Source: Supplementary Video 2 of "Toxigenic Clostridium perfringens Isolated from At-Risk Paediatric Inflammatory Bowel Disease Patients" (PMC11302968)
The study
The authors culture bacteria from gut mucosal biopsies and stool of children with, or being examined for, inflammatory bowel disease, isolate C. perfringens strains, and test how their secreted products affect several human and mouse cell types.

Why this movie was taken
It is one of the epithelial tests, made for comparison with a similar movie of the Caco2 cell line. Human adult colonic organoids were dissociated and plated as a monolayer of epithelial cells (undifferentiated state), then incubated with 10% supernatant from an overnight BHI culture of C. perfringens isolate Cp-6771. Single panel: phase contrast (grey) with green fluorescence from YO-PRO, a nucleic acid dye normally kept out of viable cells, which reports membrane permeability. Live imaging in an Incucyte S3 at 20×; the printed clock (hh:mm:ss) runs from 0 to 22:00:00 over 32 frames. The methods give one image every 20–30 min, so the frame interval in this file is uncertain. Scale bar 100 µm.

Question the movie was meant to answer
Over about a day with the bacterial supernatant, do the monolayer's appearance, coverage and dye uptake change, and if so, how and when?

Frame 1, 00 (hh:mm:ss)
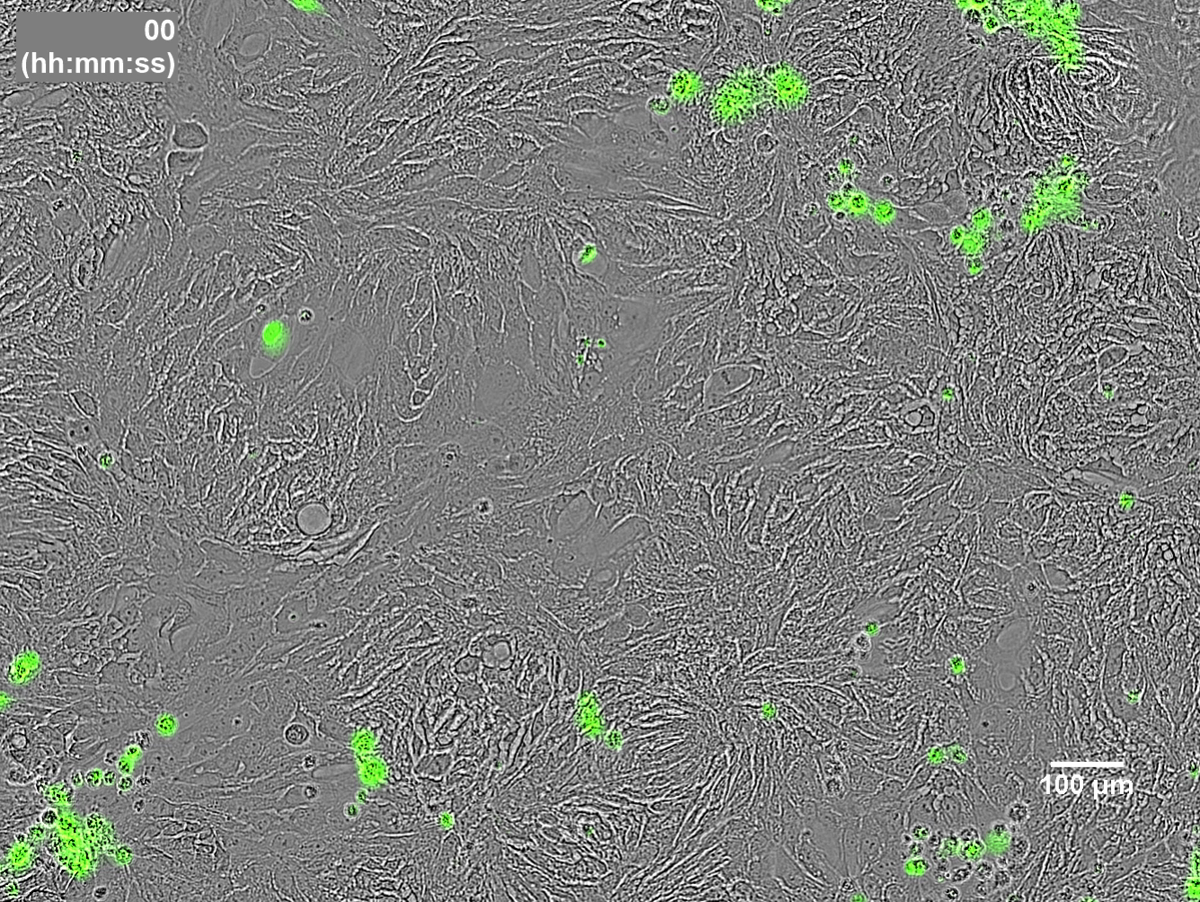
Human colonic epithelial cells, grown from the stem and progenitor cells of adult organoids, have been spread into a flat sheet. In the gut, such cells seal themselves to their neighbours with tight and adherens junctions and anchor to matrix below, so the barrier depends on intact membranes and on contacts under cytoskeletal tension. Kept undifferentiated, this layer should consist mainly of proliferative cells with few mature absorptive or goblet cells. The C. perfringens supernatant now tests that barrier. Strains of this species can secrete phospholipase C (alpha-toxin), the pore-former perfringolysin O and proteases, but what Cp-6771 releases is not shown here. YO-PRO reports when a membrane becomes permeable enough for the dye to reach nucleic acids.

At the start the sheet is essentially confluent: densely packed, elongated cells form swirling, ridged tracts between patches of broad, thinly spread cells, with no obvious bare gaps. Nearly all of these attached cells exclude YO-PRO, so their membranes are intact. The dye marks scattered round cells and clumps, probably cells that died during dissociation and plating or were shed onto the sheet. Because they are positive at time zero, they form the baseline and are weak evidence of toxin action. A few smooth, round, dye-negative structures may be vacuoles or small fluid-filled lumens.

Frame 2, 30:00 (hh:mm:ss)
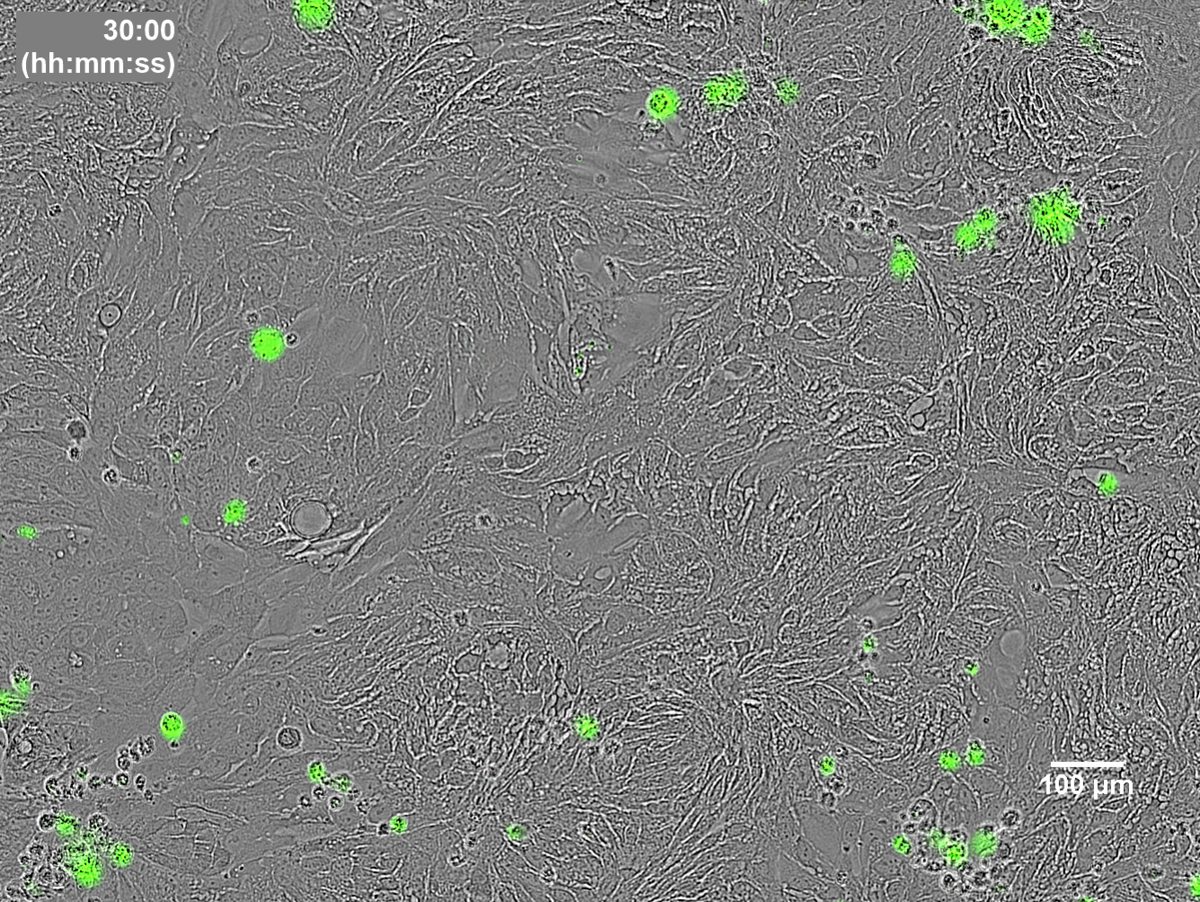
The sheet has probably not changed its own shape much in the first half hour, and its membranes still exclude YO-PRO. The ridged tracts have faded across the whole layer, most strongly at the left and lower left, while the flat outlines, nuclei and nucleoli of those cells have become crisp. That pairing is what a lower focal plane through an unchanged layer would show. Relaxation of actomyosin tension or slight swelling after the medium change could add to it, so later frames must show whether the smoothness persists. The layer remains continuous, with no clear gap opening.

YO-PRO still marks only loose round cells and clumps, and its total area has dropped by about a third as several clumps drifted away. In the lower-left cluster, a chain of round dead bodies has stayed in the same arrangement while several of its members lost their dye, perhaps because nucleic acid leaked out or was degraded. Near the upper right the bodies were reshuffled, so loss there could simply be drift. The smaller signal does not mean that dead cells recovered.

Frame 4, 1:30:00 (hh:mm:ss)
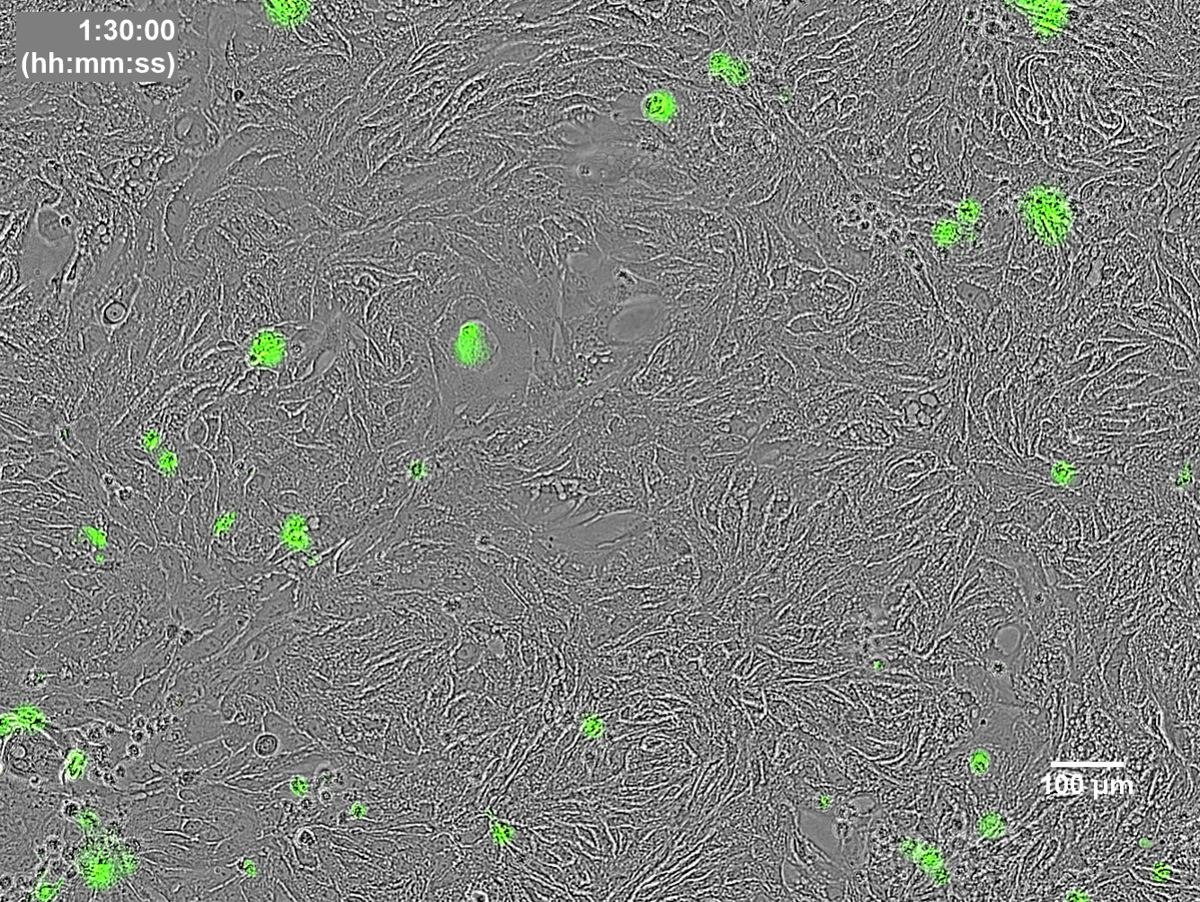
The sheet still holds together at 1.5 h, and almost all its cells keep YO-PRO out, but one attached cell now appears to have lost its membrane barrier. In the left-centre, a smooth, oval YO-PRO signal has appeared inside a very broad, flat cell, unlike the speckled loose clumps. It is probably the enlarged nucleus of a permeabilised cell. Toxin pores or lipid damage could cause this, but so could spontaneous death of a stressed giant cell; one event cannot separate them.

The flattened areas have regained their ridges and visible borders, first toward the upper left, then lower left. Such a quick and complete return argues against relaxation or swelling of the cells and fits a plate that was still settling through focus.

Just left of centre, the large, round, dye-negative structure was gone by 1 h, and a YO-PRO-positive clump lies beside its former site. It may have collapsed, but the clump could simply have drifted there.

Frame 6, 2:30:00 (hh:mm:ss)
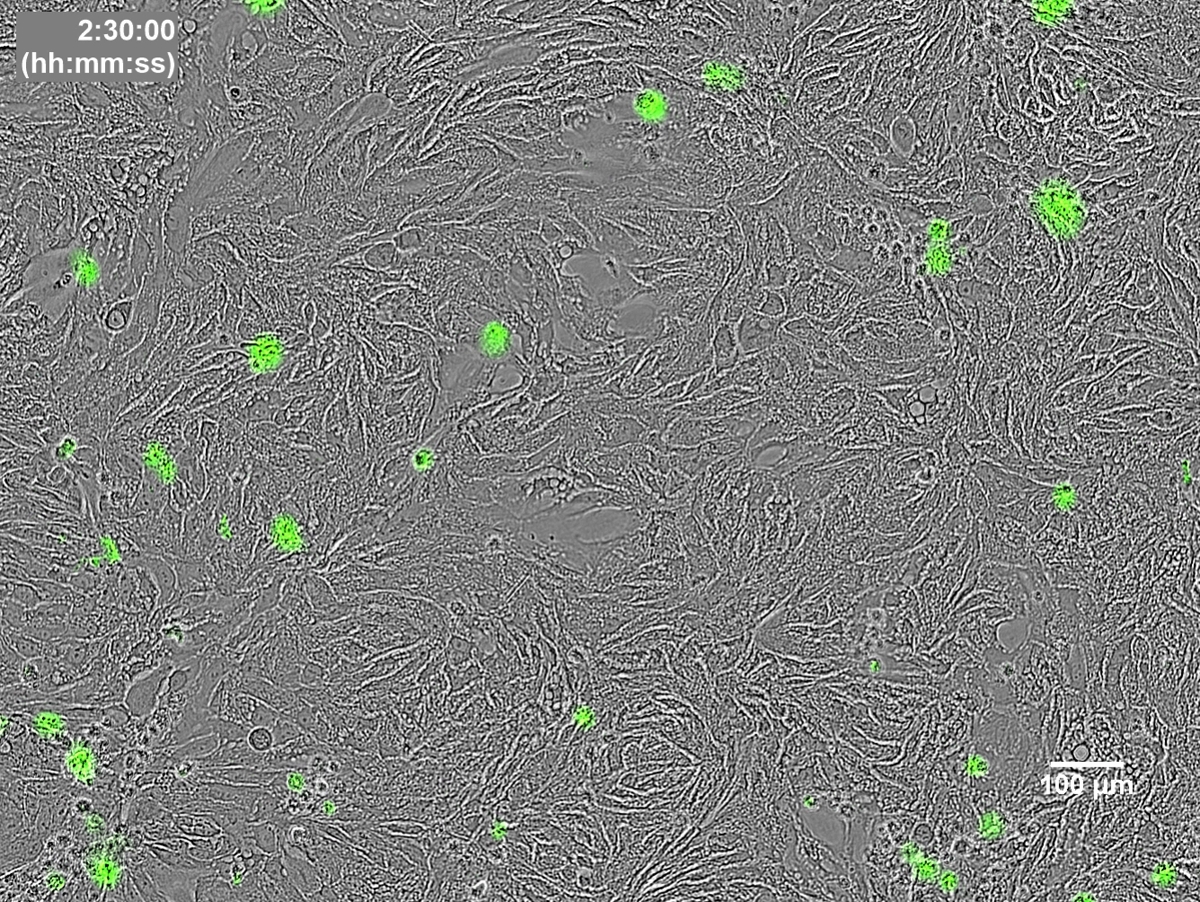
The sheet remains continuous at 2.5 h, and membrane failure is still rare and concentrated in the broad, flat cells. The giant permeabilised cell is now collapsing: its YO-PRO-positive nucleus has become smaller and rounder and has shifted toward the cell's edge, while its thin body has shrunk to a narrow patch. This supports death of an attached cell rather than a passing clump. Ridged neighbours have closed in without leaving a hole, so they are probably being pulled in by the shrinking cell, crawling into its space, or both.

Near the left edge, a second flat cell developed dark inclusions by 2 h, and a YO-PRO signal lies at its margin by 2.5 h. It has probably also lost its membrane barrier, though a clump could have landed there. Thinly spread cells may be more vulnerable to secreted toxins, but two cases cannot exclude stress already present. The surrounding sheet looks more ridged, hinting at tighter packing or contraction, while nearly all its cells still exclude the dye.

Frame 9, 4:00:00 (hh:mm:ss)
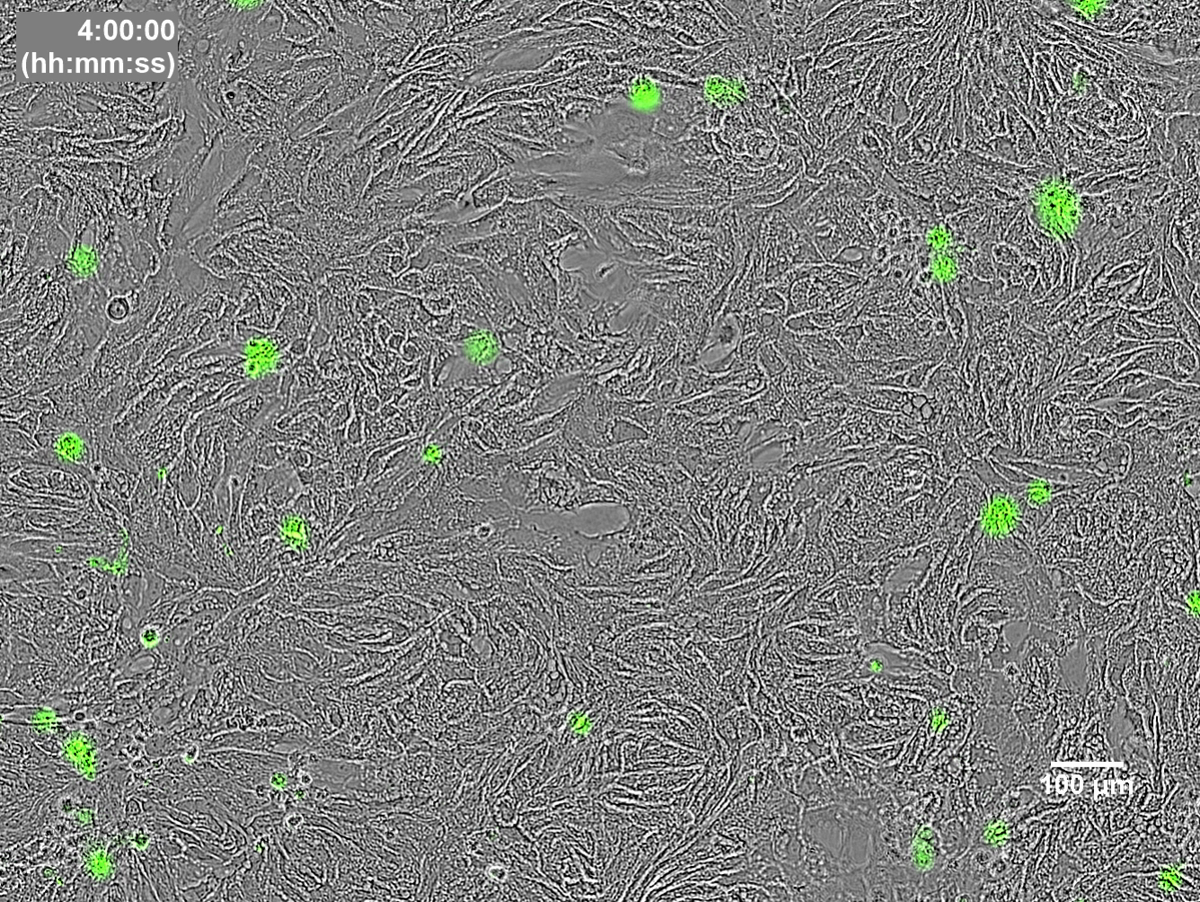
The sheet still tolerates the supernatant at 4 h: nearly all attached cells exclude YO-PRO, no bare gap has opened, and the ridged tracts show no clear progressive contraction. What continues is local turnover of dying cells. The flat cell near the left edge kept its broad body until 3 h and lost it by 3.5 h, while its YO-PRO-positive remnant stayed in place. This strengthens the case for death there, and its neighbours have covered the space, probably by spreading or being drawn inward. In the collapsed giant cell, the nuclear signal fell to about half its 1.5 h level by 3.5 h and has since held steady, perhaps because the nucleus condensed and lost some DNA before stabilising.

Other flat cells are behaving differently. A smooth, dye-negative patch near the lower right has widened, suggesting that thin cells are spreading there, perhaps as crowded neighbours pull away. Flatness alone therefore does not predict immediate membrane failure.

The large speckled YO-PRO-positive body that appeared on the right between 3.5 and 4 h is much too big for a typical single nucleus. It is probably a drifting dead clump rather than newly permeabilised epithelium.

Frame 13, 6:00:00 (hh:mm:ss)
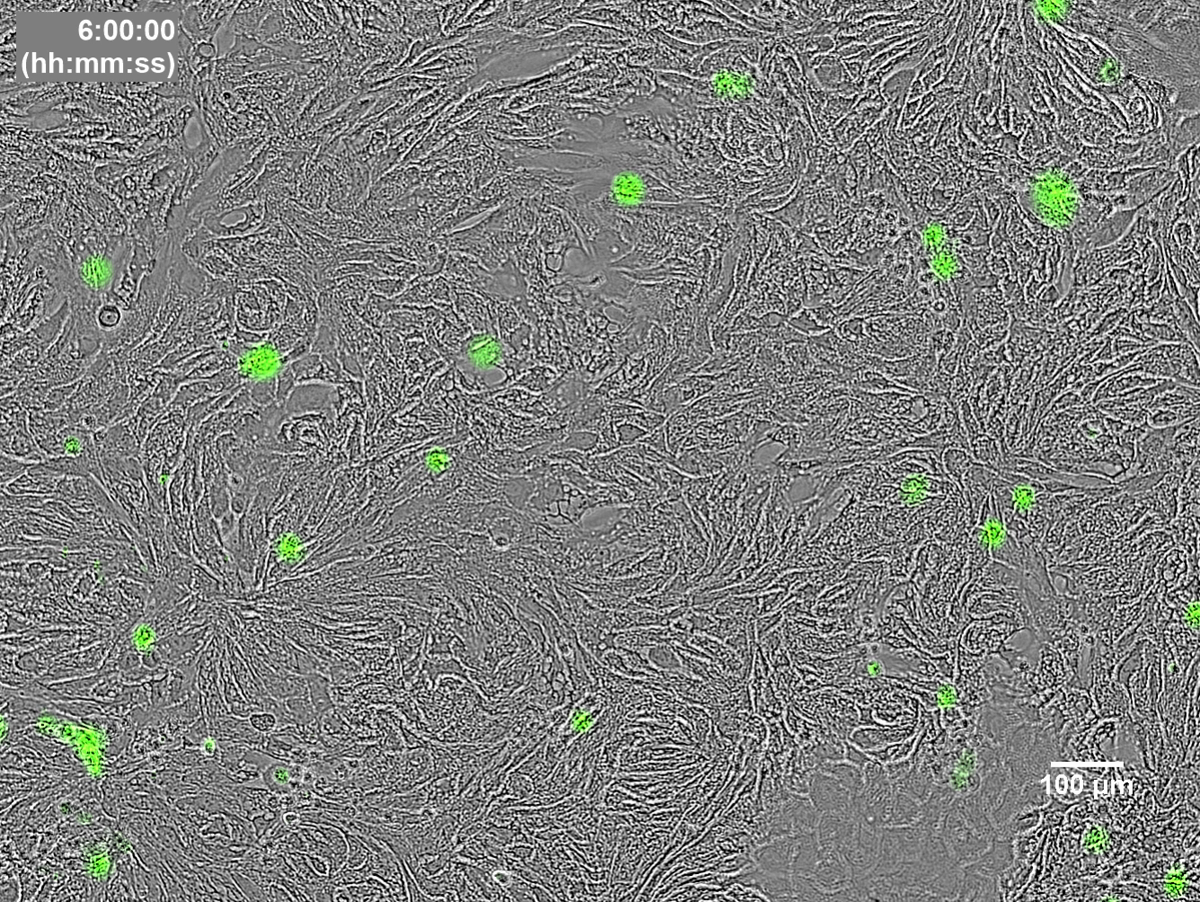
The layer is now pulling part of itself into tension centres, with no matching rise in YO-PRO uptake. Left of centre, ridged cells have turned toward one point; their alignment begins to rise at about 4.5 h and forms an unmistakable star by 5.5 h, and a weaker convergence is forming at right. Where tissue around the star can be followed, it has moved inward at a few micrometres per hour. That fits actomyosin contraction transmitted through cell–cell junctions, although collective migration toward the point could look the same.

At lower right, the smooth patch has grown to roughly 350 µm wide, most of it within the hour after 4 h, with a scalloped border against the ridged cells. Its edge advanced many times faster than the neighbouring cells move, and those neighbours show no sustained retreat. Wholesale retraction is therefore unlikely; cells flattening in place or a local change of focus fits better. Faint curved outlines inside suggest that thin cells still cover it.

The patch has no field of YO-PRO-positive nuclei, so mass membrane failure did not open it. The dead giant cell's nucleus remains brightly labelled where it collapsed, so a permeabilised nucleus in this layer can keep its dye for hours.

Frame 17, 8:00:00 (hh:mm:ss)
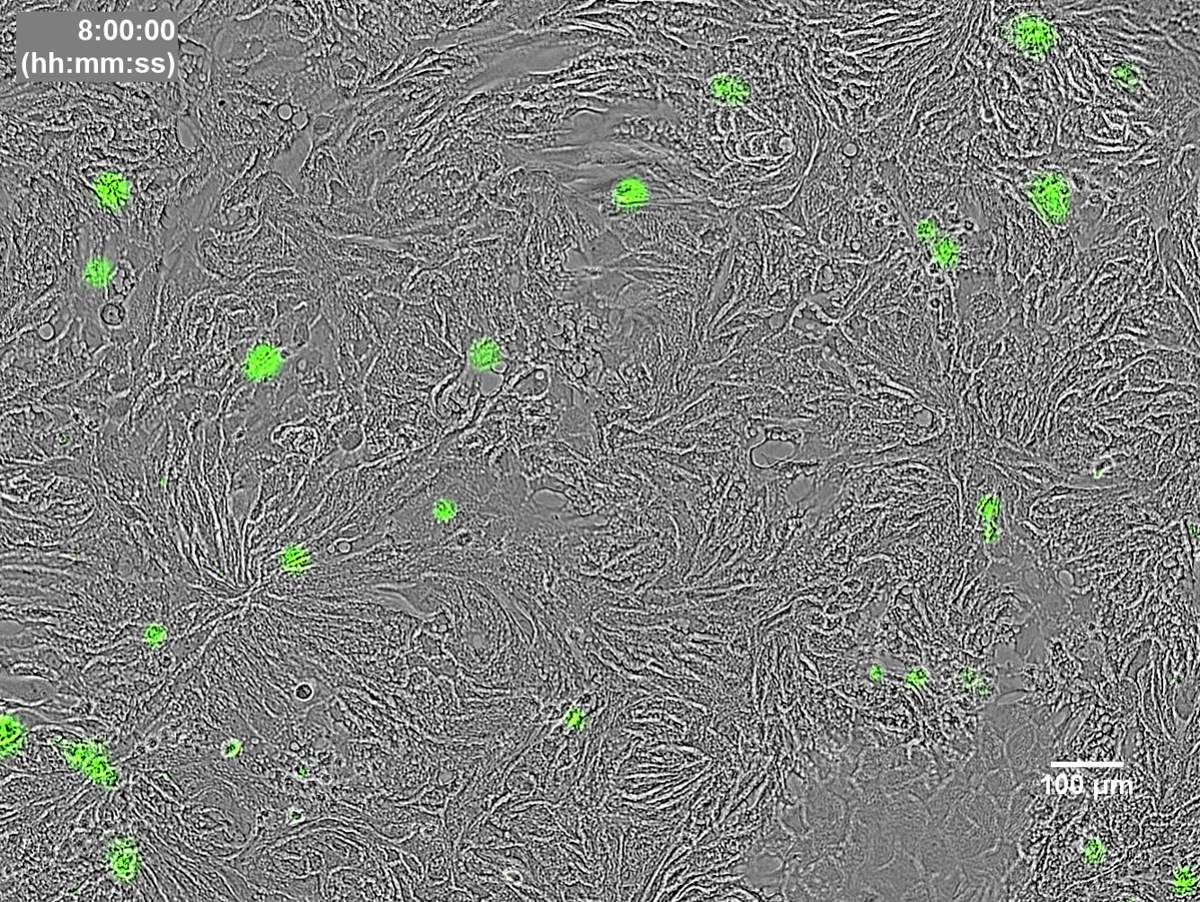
The epithelium is reinforcing its tension centres, still with no wave of membrane failure. The left-centre star has persisted for more than two hours, and the cells on its upper side have drawn into straighter, cable-like bundles, while the right-hand convergence has sharpened. This fits sustained actomyosin pull passed through intact cell–cell junctions, although undisturbed monolayers can also organise this way.

The large lower-right patch has stopped expanding and its left border has moved slightly inward. Faint cell-like outlines persist inside, making thin cells more likely than bare matrix. A narrower smooth zone has extended between this patch and the right-hand convergence, perhaps where tissue is being pulled thin.

YO-PRO reveals no convincing new attached nuclei. The bright body at upper left, first seen at 7.5 h, has moved by 8 h, so it is probably a loose dead clump. Small dye-negative round bodies are now more noticeable, perhaps vacuoles or blebs, and may be an early sign of stress.

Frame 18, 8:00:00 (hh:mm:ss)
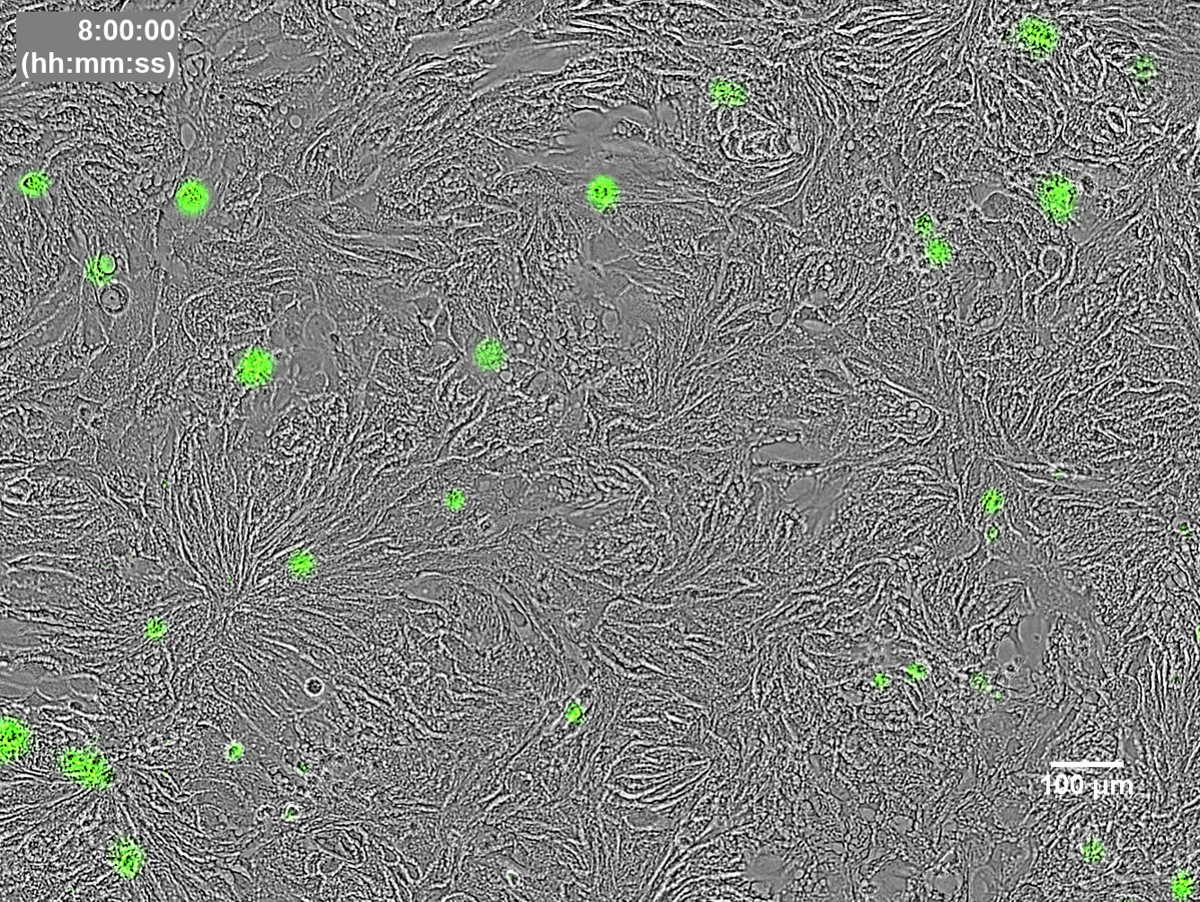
The epithelium turns out to be covering its largest apparently thin area, and it keeps its tension centres, so the layer is not coming apart. The clock still reads 8:00:00, but the cells have rearranged about as much as they do over an hour. Nearly the whole lower-right patch, some 300 µm across, now shows textured tissue with cell outlines and small round bodies, leaving only small smooth islands. Cells here move only several micrometres per hour, so neighbours could not have crawled across it in one step. The cells were probably there all along, and focus, or their thickness, changed. This makes it unlikely that lost adhesion, for example through proteases, had opened the sheet.

The left-centre star keeps its focus and the right-hand convergence persists, suggesting that junctions still transmit contractile pull. Elsewhere, smooth cells at the upper centre stand out more.

YO-PRO shows no field of newly labelled attached nuclei. The bright bodies at upper left have changed position, as loose dead clumps would, while several others, including those below the right-hand convergence, have shrunk or dimmed.

